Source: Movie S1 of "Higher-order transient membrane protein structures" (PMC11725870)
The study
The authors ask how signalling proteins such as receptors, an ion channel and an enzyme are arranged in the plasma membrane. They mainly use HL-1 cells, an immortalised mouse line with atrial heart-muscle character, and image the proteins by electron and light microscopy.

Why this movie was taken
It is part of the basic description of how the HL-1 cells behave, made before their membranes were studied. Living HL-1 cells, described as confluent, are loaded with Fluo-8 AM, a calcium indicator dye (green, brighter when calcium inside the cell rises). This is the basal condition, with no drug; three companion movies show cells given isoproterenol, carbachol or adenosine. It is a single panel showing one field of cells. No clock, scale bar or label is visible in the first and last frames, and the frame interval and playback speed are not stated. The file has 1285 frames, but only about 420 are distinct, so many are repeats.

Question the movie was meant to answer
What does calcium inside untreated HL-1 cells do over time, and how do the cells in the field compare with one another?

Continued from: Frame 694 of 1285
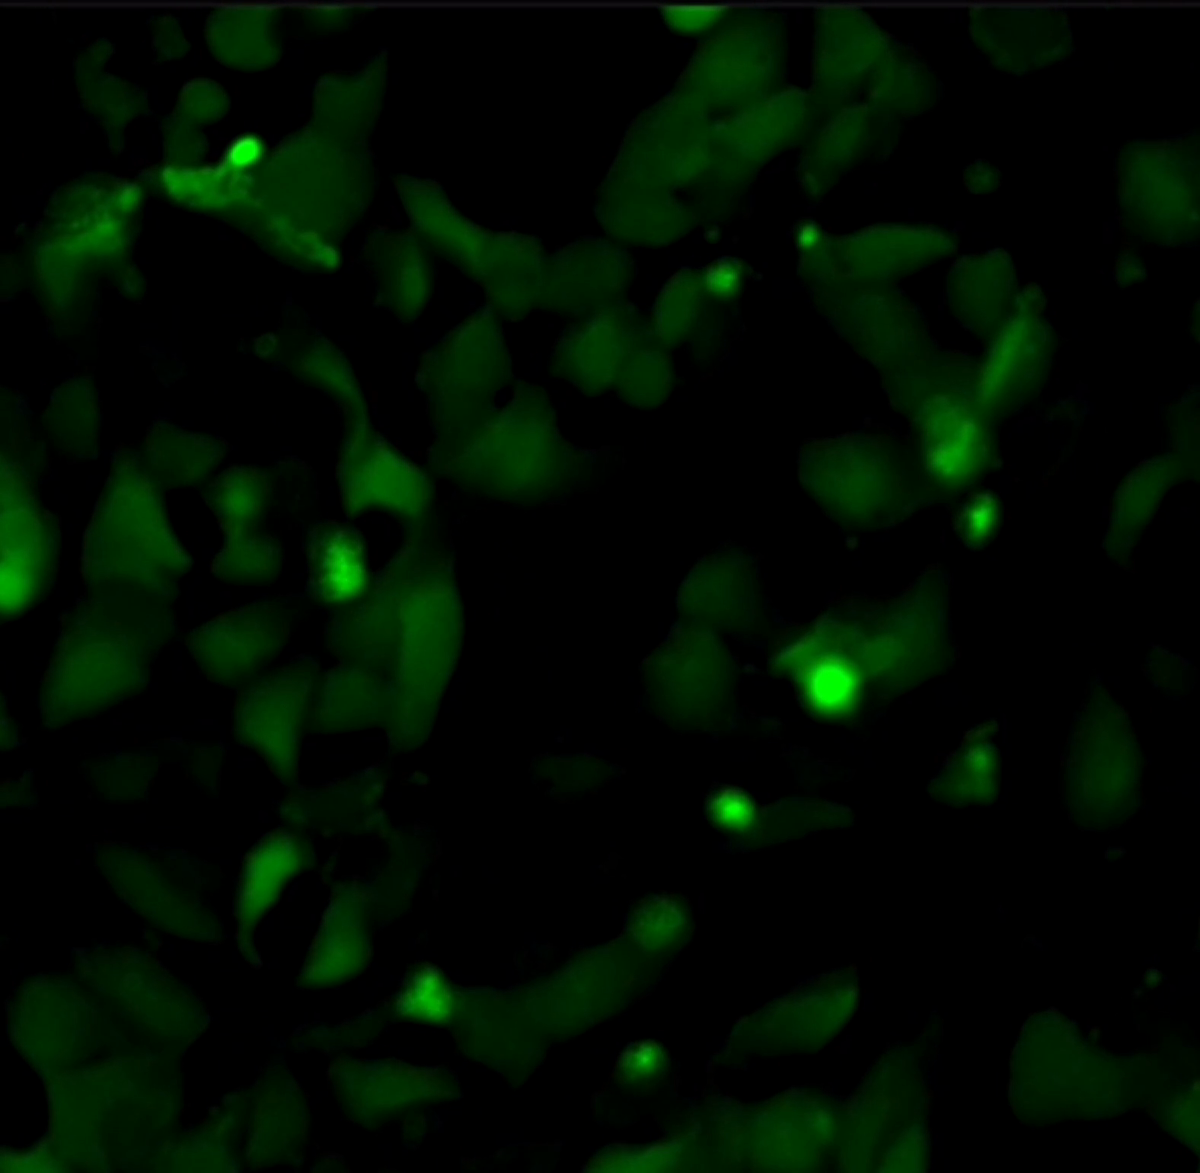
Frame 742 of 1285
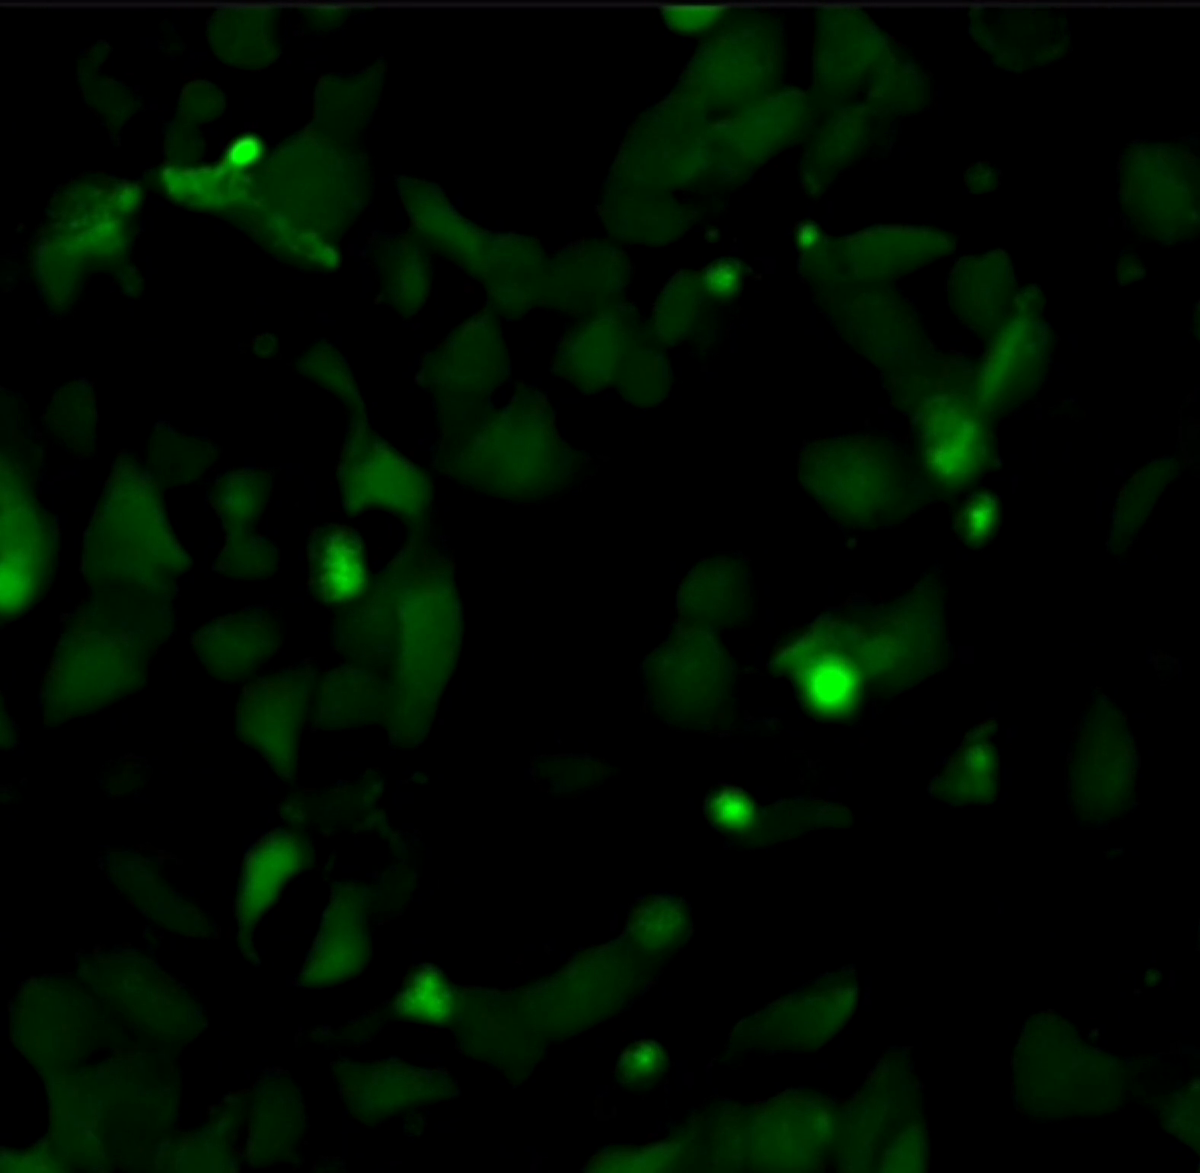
The responsive HL-1 cells complete most of their recovery from the sixth calcium rise, and none visibly fires again. Fluo-8 signal falls smoothly around the left-hand pair, in the upper-left corner, along the lower left and in the slender extension, whose faint surroundings vanish. The left-hand cells that were still raised earlier now approach their low baseline, so their clearance is delayed or slower, not incomplete.

The right edge is also still falling: the crescent-shaped cell becomes slim and dim, and the thin cell beside it disappears from view. About 130 movie frames have passed since that side last began to fire, slightly longer than the previous spacings. The rhythm is therefore regular but not exact, as expected if each cycle waits for a pacemaker cell to drift to threshold or for its stores to refill; neither is measured here.

The compact bright cell beside the pair and the central cells fade too. Loss of dye signal therefore probably adds to the decline, although the much larger proportional fall in the dim responders still mainly reflects calcium removal.

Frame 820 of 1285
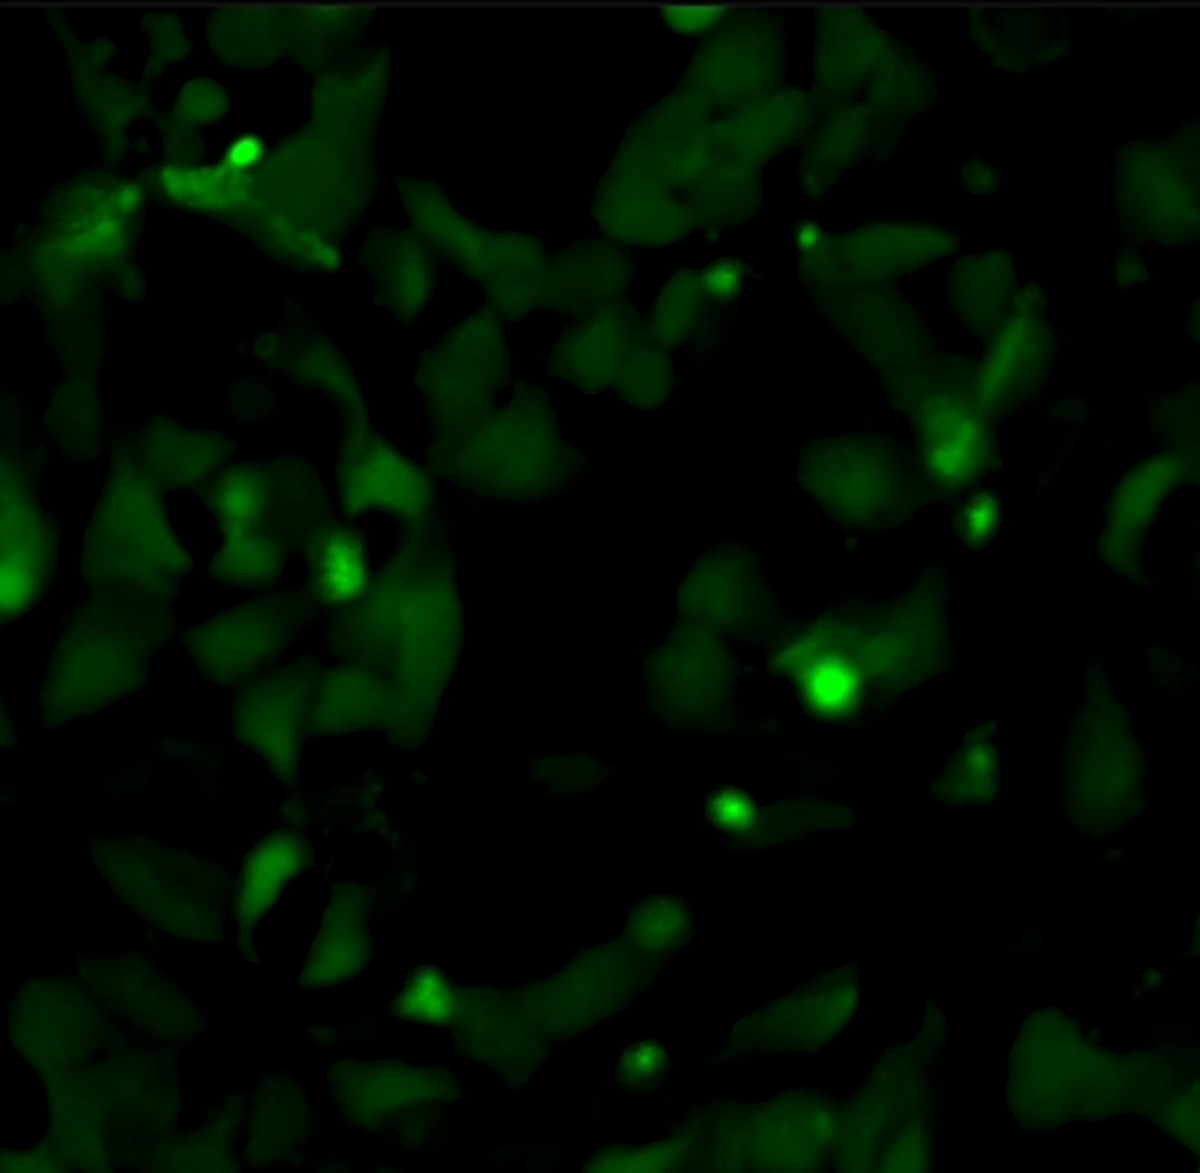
The HL-1 layer breaks its usual sequence: the bottom-left cells fire a calcium rise alone, about 144 movie frames after their last one, while the crescent-shaped cell is almost lost from view and the rest of the left is still draining. The spindle-shaped cell just above them also brightens, but the rise fades out below the left-hand pair. A local pacemaker or a wave entering from below would explain it; the weak spread suggests poor gap-junction coupling to the cells above.

About 21 frames later the right edge fires, with the pear-shaped cell and lower-right group, followed by the upper central cells, the cells around the left-hand pair, one of them as a faint rim, and last the upper-left corner. This seventh main rise keeps the right-to-left order across the upper field. Most bottom-left cells do not respond to it, probably because they are still refractory, whereas the spindle-shaped cell brightens a second time.

The right-edge spacing is about 174 movie frames, against the usual 123. A skipped beat would nearly double the interval, so slower pacemaker drift or store refilling there is more likely. By the end, the earliest cells have begun to dim.

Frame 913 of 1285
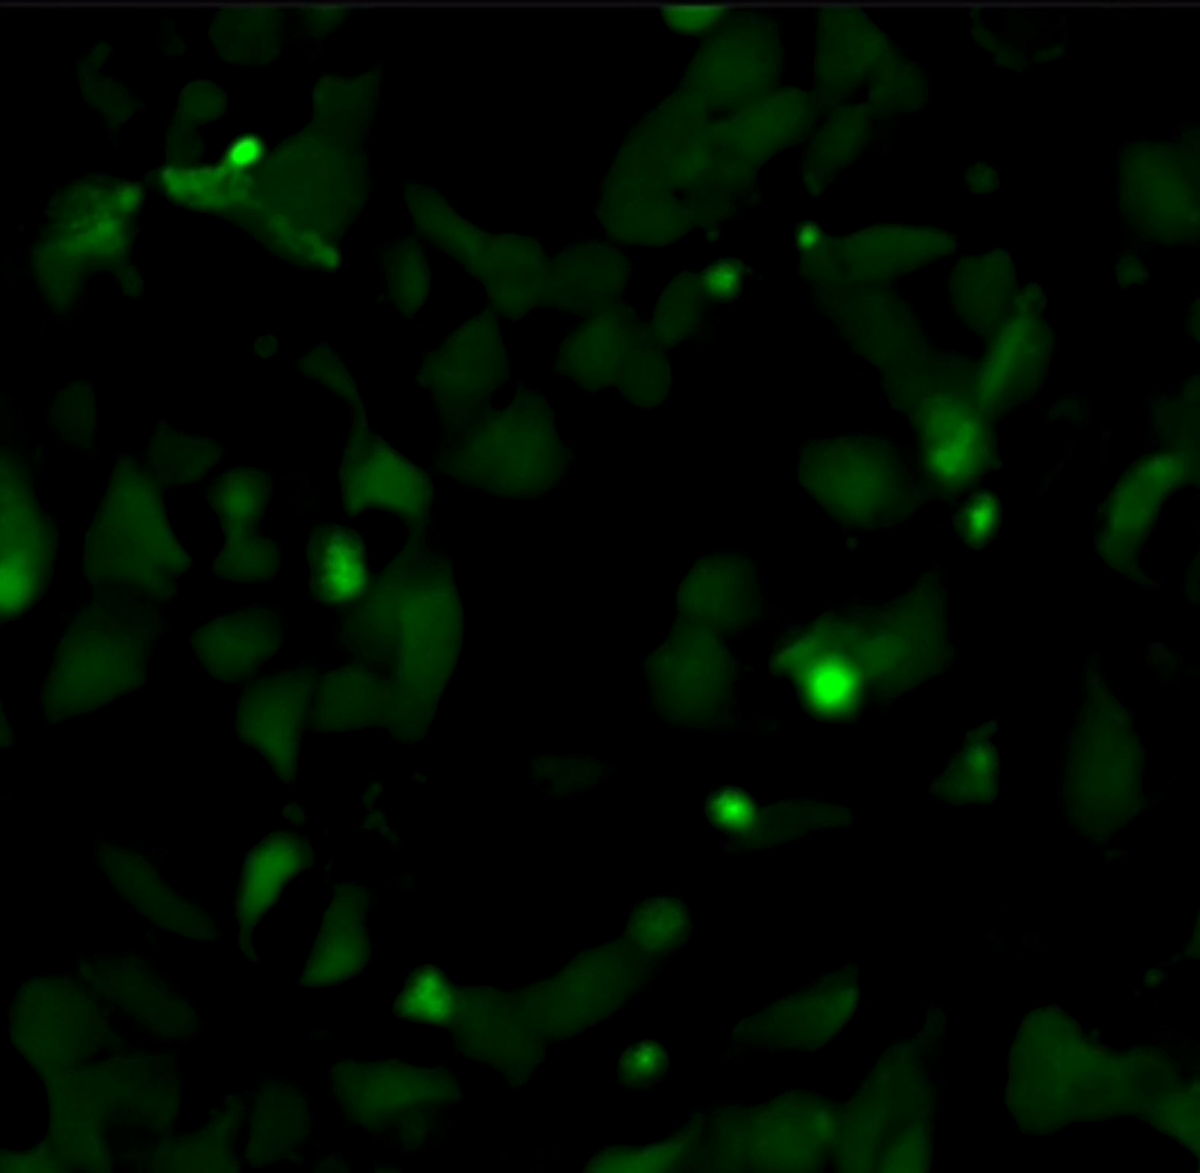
The HL-1 cells clear the seventh main calcium rise, and the bottom-left cells then fire alone for a second time, about 120 movie frames after their first solitary rise. Fluo-8 signal meanwhile drains steadily around the left-hand pair and in the upper-left corner, which do not follow. Only at the end, about 24 frames later, do the crescent-shaped cell, its neighbour above and the lower-right group jump in brightness.

The bottom left therefore leads the right edge again, by almost the same delay. Two separate pacemakers of similar period would fit, and so would a common source outside the field that reaches the bottom left first and the right edge later. No comparable rise is seen crossing the dim cells between them. The right-edge spacing is back to roughly 123 frames, so the long seventh cycle was a single delay rather than lasting slowing or exhaustion.

Near the upper left, the diffuse signal below and around the granular cell fades, but its granules stay bright. This supports dye trapped in organelles, apart from the cytosolic calcium cycle, although some of the fading signal may belong to an underlying neighbour.

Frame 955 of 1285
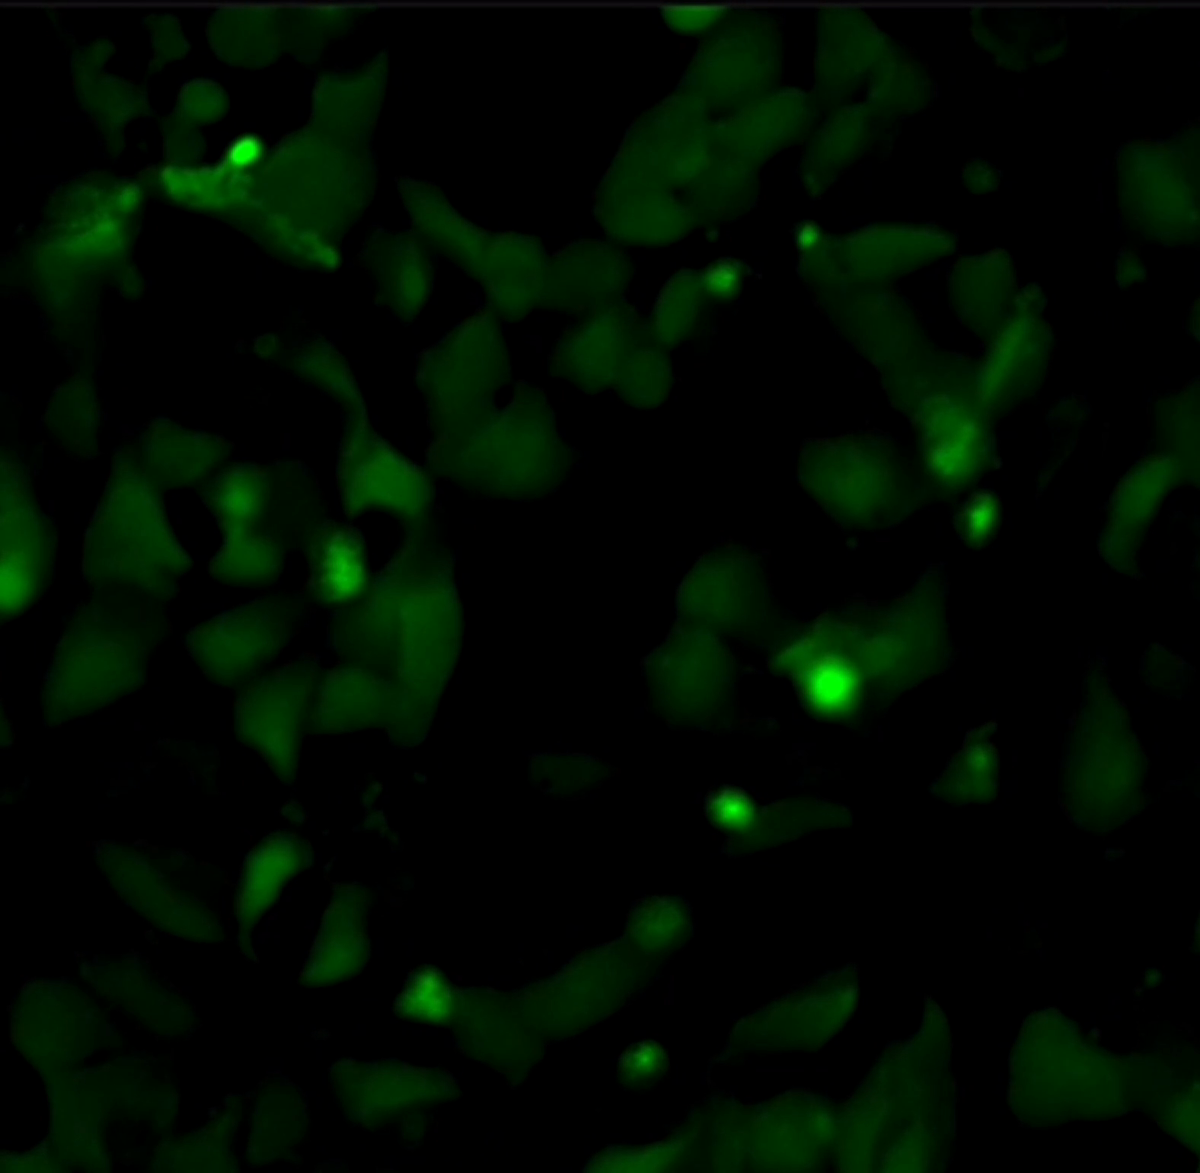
The eighth main calcium rise crosses from the right edge to most other responsive HL-1 cells, which then begin recovering without firing again. Fluo-8 signal jumps first around the left-hand pair and in the slender extension, while the upper-left corner cells are still dim; they brighten a moment later. This repeats the seventh rise's order across the upper field, and a stable path through gap junctions explains it most simply, though pacemakers with fixed delays could mimic it. Most bottom-left cells, which fired alone shortly before, do not join and go on fading, probably because they are still refractory; the spindle-shaped cell above them does respond.

The faint cell beside the pair again appears as a rim before its centre fills, as expected if nuclear calcium lags.

At the far upper left, diffuse signal spreads around and below the granular cell while its granules change little. Its return with the wave strengthens the separation between trapped dye and cycling cytosolic calcium, although an underlying neighbour may supply some of it. By the end, the crescent-shaped cell has started to dim, while many left-hand cells remain raised.

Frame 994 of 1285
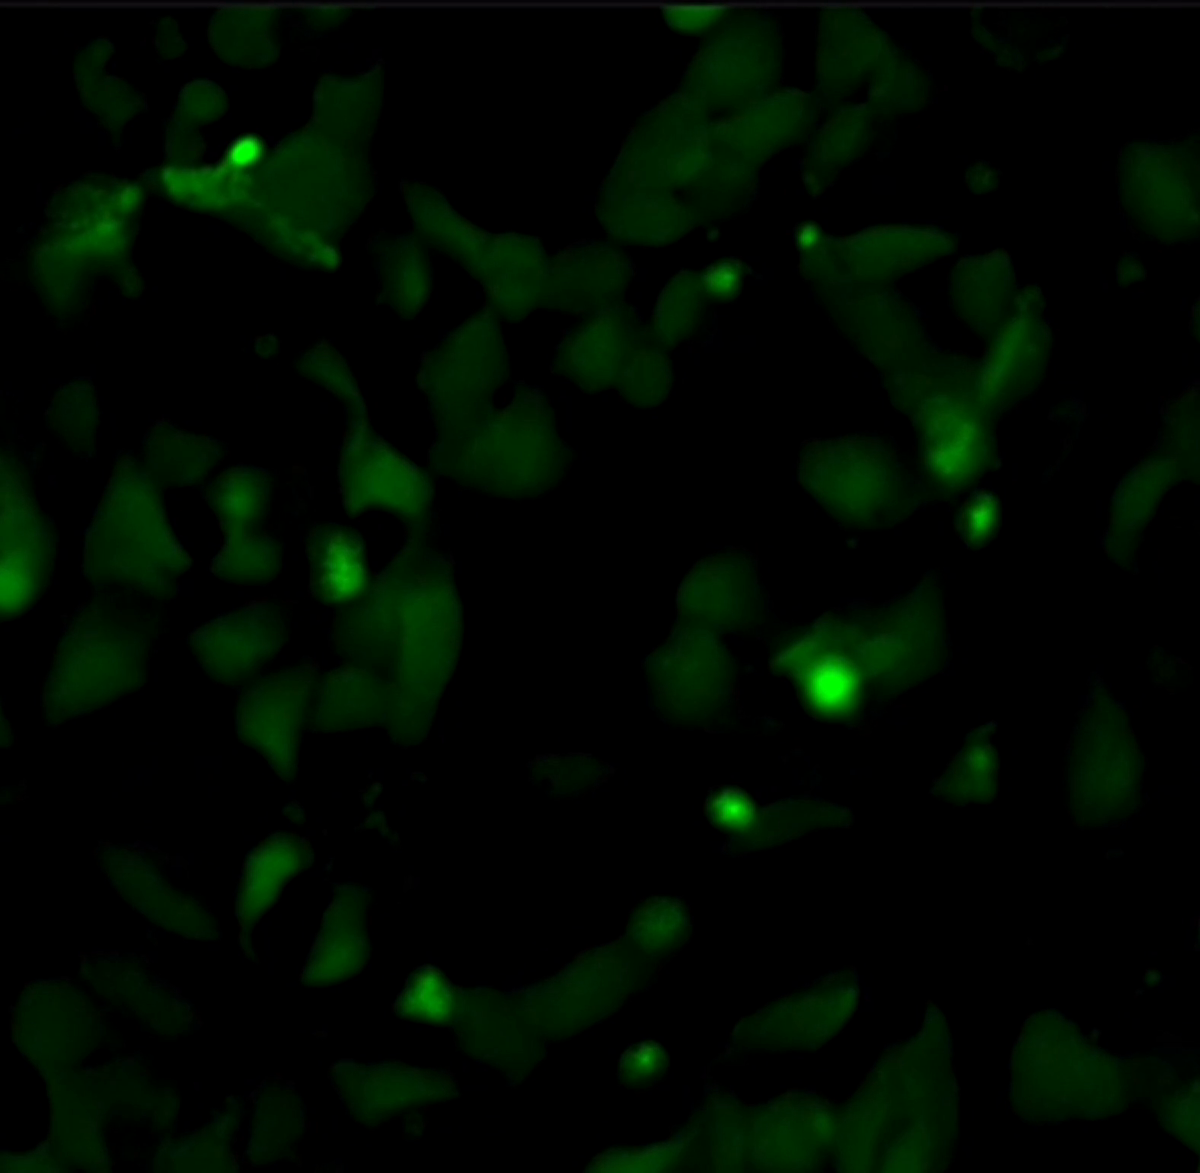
The responsive HL-1 cells spend this interval clearing the eighth calcium rise, and none visibly fires again. Fluo-8 signal falls smoothly around the left-hand pair, in the upper-left corner and in the slender extension, while the crescent-shaped and pear-shaped cells at the right drift lower still. The faint cell beside the pair drops close to invisibility well before its brighter neighbours reach baseline. That probably reflects its weak dye signal, so it need not mean faster SERCA or exchanger removal.

The diffuse signal below the far upper-left granular cell drains away while its granules persist, repeating what followed the seventh rise. The compact bright cell just beside the left-hand pair also keeps distinct bright spots while its overall signal falls by several per cent. Dye trapped in organelles could explain both, and it would partly mask any cytosolic transient in such bright cells, so the small size of their changes does not prove that they are quiescent.

